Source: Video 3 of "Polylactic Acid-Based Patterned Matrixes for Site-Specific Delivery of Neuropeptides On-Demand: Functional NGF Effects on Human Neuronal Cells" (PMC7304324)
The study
The authors load nerve growth factor (NGF) into a patterned array of sealed PLA microchambers (wells 10 µm across, 20 µm centre to centre) with gold nanorod aggregates in the walls, grow differentiating N2A cells on top, and open chosen chambers with a focused 830 nm laser. The paper calls N2A human; the name usually means a mouse neuroblastoma line.

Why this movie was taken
It is a closer view of a representative cell from a longer time-lapse (Movie 2), for a period after laser opening. Chambers were opened in three rounds about 20 h apart; which round precedes this clip is not stated. Transmitted-light images carry a colour grid from microparticle image velocimetry: normalised velocity, blue minimal movement, red maximal. This is computed motion, not fluorescence. Red circles are said to mark opened chambers, but are not evident in the first and last frames. Single panel; printed clock 37 h 30 min to 43 h 00 min, one image every 10 min. Scale bar 40 µm.

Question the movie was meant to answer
How do a cell and its processes behave on the array after nearby chambers are opened, and is there any spatial relation to those chambers?

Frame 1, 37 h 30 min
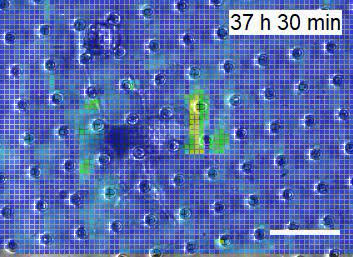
Neuron-like N2A cells are adhering to a polymer floor patterned with sealed PLA wells, each a small store of NGF. When the laser heats the gold nanorod aggregates in a chamber wall, the chamber should open and leak NGF, creating a local source. In NGF-responsive neurons, NGF binds TrkA and p75NTR, and signalling through PI3K and MAPK promotes neurite growth; N2a cells extended neurites in 50 ng/mL NGF over 48 h in other work [PMC4643974]. No circles are drawn here, but the companion time-lapse marks three neighbouring wells in this field as opened just before this frame. The nearest is about 65 µm, or three well spacings, from the central cell's body.

The central cell lies across several wells, its dark and bright sides probably the two slopes of one raised body. Thin lines already leave it, one running below the body past two wells and one toward a rounder cell or clump. Computed motion is low over the body and strongest along its far flank, the side nearer the opened chambers. That could be an active margin, but the map gives speed without direction and one frame cannot separate extension from retraction. Nothing yet reaches an opened chamber.

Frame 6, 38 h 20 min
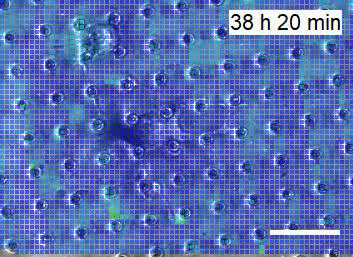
The central cell stays over the same wells for these 50 minutes while its margin remodels in bursts. The dark near-flank side of the body draws in by roughly a third to half of the well spacing by 38 h 00 min; its upper part is back out by 38 h 20 min, leaving a narrower, wedge-shaped side. Actin-driven edges in other neuronal cells alternate between protrusion and retraction over minutes while adhesions hold the body, which would fit.

The far flank, which faces the opened chambers, also changes. Its broad bright margin gives way at 38 h 10 min to inward-curving edges strung between wells, probably a thin lamella pulled between adhesions, and a faint line runs on beyond by 38 h 20 min. Computed motion there fades, returns at 38 h 10 min together with a patch on the near flank, and is nearly gone ten minutes later. A sharp peak at 38 h 10 min sits on a well crossed by the strand toward the clump.

The clump shows motion along one side without leaving its wells. The line below the body persists. No process is traceable beside the nearest opened chamber, so this interval shows edge activity but no outgrowth to the NGF source.

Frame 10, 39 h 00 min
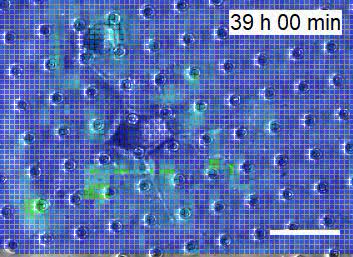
The central cell gathers into a thicker, more compact body while staying over the same wells. Between 38 h 20 min and 38 h 40 min its outline sharpens into an angular shape with inward-curving edges and pointed corners, and it largely keeps that form to 39 h 00 min. Such edges would fit actomyosin tension between fixed adhesions.

The line below the body, present since the start, becomes beaded by 38 h 40 min and broken by 39 h 00 min, as a thin process losing tension or retracting might. The strand toward the clump also changes course: by 39 h 00 min it passes beside the neighbouring well, about 13 µm to the side of its earlier path. Either its middle swung free of the floor or a second strand has become visible.

Motion stays low over the body but rises below it by 39 h 00 min, and along one side of the clump; shifting, straight-edged patches elsewhere suggest tracking noise. On the far flank a pointed corner faces the side of the opened chambers at 38 h 40 to 38 h 50 min, but no process is traceable beside the nearest one, so there is no sign yet of growth to the NGF source.

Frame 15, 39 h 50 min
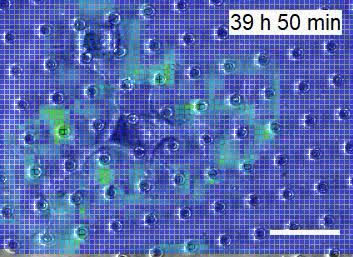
The central cell's body stays anchored while a much wider zone around it becomes active, probably the ruffling edge of a thin, spread lamella. From 39 h 10 min, computed motion gathers in a broken ring one to three wells from the body, strengthens at 39 h 20 to 39 h 30 min, then weakens. At 39 h 30 to 39 h 40 min the ring takes in the floor beside the nearest opened chamber, where motion had been low, with mostly quiet wells beyond. Some apparently empty wells may therefore lie beneath very thin cytoplasm, although blocky, isolated peaks remain suspect.

The body margin also remodels. A dark, curved edge becomes clearer around one lower well, a thin line briefly links wells on the far flank at 39 h 30 min, and a curved margin sweeps out from the near-flank corner by 39 h 50 min. These could be folds or lamellar edges shaped by actin protrusion and actomyosin pull. The strand toward the clump is clearest at 39 h 10 to 39 h 20 min, then fades.

Motion beside the opened chamber would be expected if the cell were exploring toward it, but the ring is just as active on the side facing away, so no directional bias toward NGF is shown.

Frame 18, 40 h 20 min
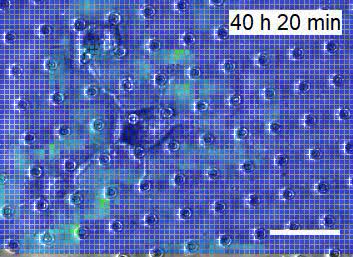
The central cell probably contracts over this half hour, its thin margin drawing in between points that stay stuck to the floor. The near-flank edge of the body moves inward by about a quarter of the well spacing (5 to 6 µm), as motion crosses the body itself at 40 h 00 min and a bright rim borders that edge at 40 h 10 min. On the far flank the margin curving around one lower well straightens and the bright side of the body narrows to a taper, perhaps the base of a forming process.

Three thin lines radiate from the cell by 40 h 20 min, one reaching toward the clump, one from the near-flank side and one below the body. Their sharpening as the edge withdraws favours retraction fibres or neurites pulled taut by actomyosin over new growth, so the clump strand that seemed to fade probably persisted at low contrast.

The outer ring of motion flares and then largely quietens by 40 h 20 min, fitting a burst of remodelling. One block of motion lies beside the nearest opened chamber at 40 h 10 min and is gone ten minutes later. No continuous process reaches that chamber, so the contraction cannot be tied to NGF.

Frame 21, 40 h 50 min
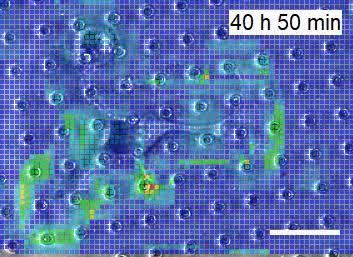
The central cell now draws out a slender process from its far flank, on the side where the chambers were opened. By 40 h 40 min the bright taper has become a narrow stem about two wells long, and from its end a thin arm turns toward the well next below the nearest opened chamber; both are still traceable at 40 h 50 min. The wells themselves look no sharper, so a general change of focus is unlikely to have revealed it. Tip growth and a spread lamella narrowing into a strand would look alike here.

The body meanwhile reverses its earlier inward pull. Its dark side moves back toward the near flank by about a third of the well spacing, slowly until 40 h 40 min and then mostly in the last ten minutes, as motion rises just ahead of it. The body is therefore not firmly anchored.

The line below the body breaks into dots by 40 h 30 min, the other lower line fades, and the strand to the clump becomes fragmentary. Retraction fibres detaching and releasing tension could allow the faster shift. The arm's heading fits attraction by NGF, but it has not reached a chamber. Field-wide stripes of motion at 40 h 30 min are an imaging effect.

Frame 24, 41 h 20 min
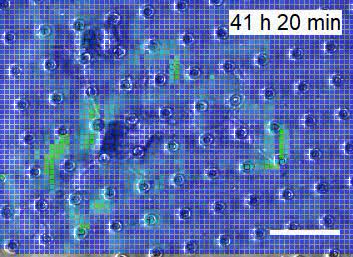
The cell's far-flank process forks. At 41 h 00 min its stem ends in a clear fork about three wells from the body, one arm heading for the well next below the nearest opened chamber. The arm fades at 41 h 10 min as motion flares around it. By 41 h 20 min a faint arc lies beside the opened chamber and another thin line runs from the fork region toward an unopened well, so the two branches point in different directions. The gaps mean continuity is not yet shown.

The body holds the outward position it had reached. Its near-flank margin forms a straight, bright-rimmed edge between two wells by 41 h 00 min and then moves hardly at all, which would fit actomyosin tension balanced by adhesions near those wells. The strand toward the clump is continuous again at 41 h 00 min, and a short line reappears beyond the near-flank corner, so losses of such lines earlier may partly reflect low contrast.

A curved margin sweeps along the lower side of the body at 41 h 10 min and is gone by 41 h 20 min, probably a lamella or fold being drawn in. One branch nearing an opened chamber is what NGF attraction predicts, but the other branch does not.

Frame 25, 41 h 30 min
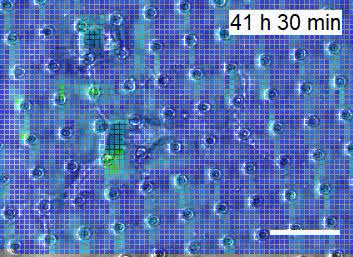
The central cell holds its position relative to the floor over these ten minutes, so its adhesions are probably still balancing the actomyosin pull. Wells and cell shift together by about 1.6 µm, less than a tenth of the well spacing, and the straight, bright-rimmed near-flank edge stays between the same two wells. Motion computed over the body, clump and many well columns is therefore mostly image displacement, not contraction or crawling.

The cell's thin processes become easier to follow. On the far flank a curved line now bends past the floor beside the nearest opened chamber, in line with the earlier arm of the fork although the piece between is faint. From the body's lower near-flank corner a second process runs past several wells toward the edge of the field, directly away from the opened chambers. The dark lower fold on the far flank again reaches toward the next well.

The strand toward the clump persists, kinked near the body, which might mean it is under less tension. Processes reaching both toward and away from the opened chambers show that NGF, if it acts here, is not the only influence on where they lie.

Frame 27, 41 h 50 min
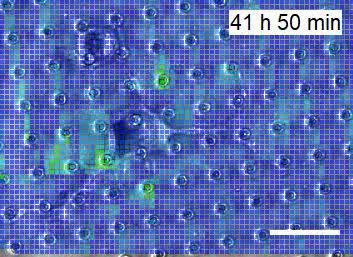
The central cell's body shifts away from the near flank, probably because adhesions there gave way and actomyosin tension pulled the margin in. The straight edge begins to withdraw by 41 h 40 min and has moved by about a fifth of the well spacing by 41 h 50 min, most at its lower corner, which leaves the well beside it. The wells stay put, so this is not image drift, and computed motion is concentrated in the vacated zone.

On the far flank, the dark fold first arches over the next well. By 41 h 50 min the bright part of the body reaches farther out and tapers between inward-curving edges to a point, from which a thin stem continues toward the earlier fork. This would fit cytoplasm being drawn into a process along a path it already held, more than fresh growth-cone advance. The curved line beside the nearest opened chamber remains, but the arm joining it to the stem is not traceable.

The process from the near-flank corner, pointing away from the chambers, stays and thickens. The strand to the clump is no longer traceable, through release or lost contrast. The body's pull toward the far flank is toward the opened side, but tension alone could produce it.

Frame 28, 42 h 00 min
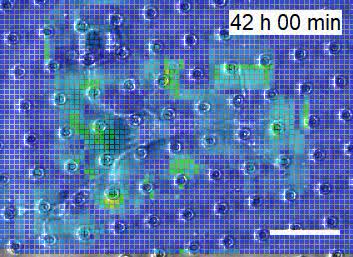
The central cell abruptly reverses its withdrawal, and its body swings back over the near flank. The dark side of the body spreads again between the two wells it had left, by roughly a quarter to two-fifths of the well spacing (5 to 9 µm in ten minutes), while the wells stay put. Fainter shading reaches farther out, but it overlaps the strongest computed motion and may be exaggerated by the overlay, cell height or focus. That is fast for steady actin-driven crawling. Release of tension on the far flank, with cytoplasm flowing back along adhesions that had held, is a plausible guess.

The bright taper on the far flank is less distinct, and a dark, narrow fold lies between two wells there, so the earlier flow into a process was probably transient. Curved bright margins run from the body toward the clump and past the lower near-flank well, probably membrane stretched between attachments; the clump strand may therefore have persisted unseen.

The curved line beside the nearest opened chamber is still present, in an area of blocky computed motion, while the stem and arm leading to it are faint. The body has swung away from the opened side, so it is not making steady progress toward NGF.

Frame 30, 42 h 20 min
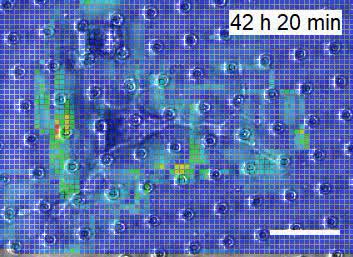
The cell's forked far-flank process becomes distinct again as the body settles. By 42 h 10 min the arm from the fork toward the well next below the nearest opened chamber has reappeared, and a thin line continues past that well beside the chamber itself. The other branch sharpens by 42 h 20 min and reaches an unopened well. Because the fork lies where it did at 41 h 00 min, the process was probably there throughout and is now thicker or tauter; the wells have not sharpened, so general refocusing is a poor explanation.

The body draws back only a little from the near flank. By 42 h 20 min its edge is again straight and bright-rimmed between the same two wells, only 2 to 4 µm behind its outermost position, so it keeps much of the ground it had regained, while the dark side of the body narrows. Stopping at this line again suggests that adhesions there resist actomyosin pull.

The strongest computed motion now lies outside the near-flank edge, perhaps thin membrane retracting, although its straight, blocky shape also fits tracking error. One branch beside an opened chamber and one ending at an unopened well leave NGF guidance possible but unproven.

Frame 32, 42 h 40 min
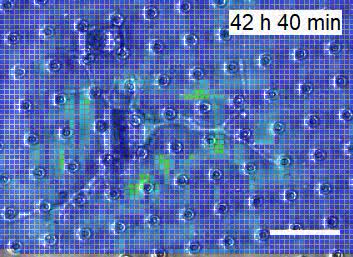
The central cell's body pulls farther from the near flank and draws out toward the long forked process on its far flank. The near-flank edge begins to give way by 42 h 30 min and has moved about a fifth of the well spacing (roughly 4 µm) by 42 h 40 min, while the wells stay put. Adhesions that had held this edge therefore probably yielded to actomyosin pull.

On the far flank, the margin sharpens into a concave arch over one well and narrows into a continuous stem that forks about 35 µm from the body, where computed motion is concentrated at 42 h 30 min. One arm runs to the well next below the nearest opened chamber and a fainter line continues beside that chamber; the other ends near an unopened well. A process in the opposite direction, from the body's lower corner past the near-flank wells, is also clearer.

Because parts of all of these were already visible, tightening or thickening explains them as well as growth does. Taut processes pulling on the body are a reasonable guess. The body's move is toward the opened side, but the opposing process means it need not reflect attraction to NGF.

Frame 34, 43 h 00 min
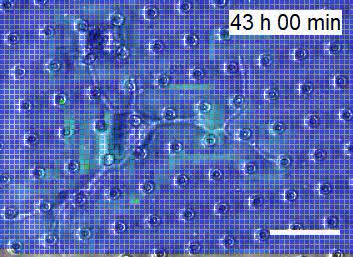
The central cell ends the clip as a compact body with several slender, taut processes, a neuron-like, multipolar shape, and one branch now lies beside an opened chamber. From the fork, this branch passes the next well and bends along the rim of the nearest opened chamber, within about 6 µm of its centre, where it can no longer be followed. It is the clearest it has been, having been untraceable there in the first hours. The other branch still reaches the same unopened well.

The body has nearly stopped moving, so tension among its attachments is probably closer to balance. Computed motion surges beneath it at 42 h 50 min and is nearly gone there at 43 h 00 min. The lower margin is then one smooth, concave line running into the process past the near-flank wells, as if a thin lamella had drawn in, though the lamella itself was not clearly seen. Two thin lines toward the clump are clearer too; contact is not proven.

Over the clip, the body swings back and forth without sustained migration. A branch ending at an opened chamber fits NGF-guided outgrowth, but the opposite process and the branch to an unopened well do not, and growth cannot be separated from thickening or tightening of an existing strand.

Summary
N2A cells sit on sealed PLA wells that store NGF, which laser heating of gold nanorods should release locally. The companion time-lapse marks three neighbouring wells in this field as opened just before the clip, the nearest about 65 µm from the central cell's body. NGF receptors can promote neurite growth, but the mechanics seen here probably reflect actin protrusion, actomyosin pull and adhesion, none of them labelled.

From 37 h 30 min the central cell stays over the same few wells. By 38 h 40 min its body becomes compact and angular. Around 39 h 20 to 39 h 50 min, computed motion forms a broken ring, probably a thin, active margin. The near-flank edge draws in by 40 h 20 min, advances by 40 h 50 min, holds until 41 h 30 min, withdraws by 41 h 50 min, swings back by 42 h 00 min and then slowly withdraws again. Meanwhile a far-flank process emerges by 40 h 40 min, is forked at 41 h 00 min, and ends with one branch beside the nearest opened chamber at 43 h 00 min. The body has not migrated appreciably.

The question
This movie answers the question partly. It shows how the cell behaves: the body oscillates over the same wells (41 h 20 min, 42 h 00 min), and long processes are distinct by the end (43 h 00 min, compared with 37 h 30 min). The wells do not sharpen, so general refocusing is a poor explanation for the far-flank process. Tip extension still cannot be separated from a thin margin narrowing or an existing strand thickening.

There is a spatial relation for one branch. No line is traceable beside the nearest opened chamber in the first hours; an arc appears there at about 41 h 20 to 41 h 30 min, and by 43 h 00 min the branch runs along the rim, about 6 µm from the chamber's centre. But its sister branch reaches an unopened well, another process points away from the chambers, and a strand runs toward the clump. Computed motion was no stronger toward the chambers than away from them. This fits guided outgrowth, as the authors describe it, without proving it: it is one cell, with no empty-chamber control, and the map carries no direction. Chambers opened about 18 h earlier probably lie near the clump as well, so the NGF background may not be simple.

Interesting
First, the cell may turn a spread margin into processes by retraction. Broad peripheral motion at 39 h 50 min gives way to strands joined by concave edges at 43 h 00 min. Confidence is moderate to low. Membrane and F-actin labels, with confocal imaging and myosin inhibition, would separate this from tip growth.

Second, the body swings 5 to 9 µm in ten minutes by 42 h 00 min, then partly returns, suggesting a tug-of-war between attachments. I am fairly sure of the reversal, less of its cause. Faster imaging with paxillin and myosin reporters, plus laser cutting of single processes, would test it.

Third, the branch that ends beside an opened chamber also threads between wells, as its sister does. NGF attraction and physical guidance by the wells could both produce this. Confidence in either is low. Comparing branch paths near opened NGF wells, opened empty wells and sealed wells, scored blind over many cells, with a TrkA inhibitor, would separate them.

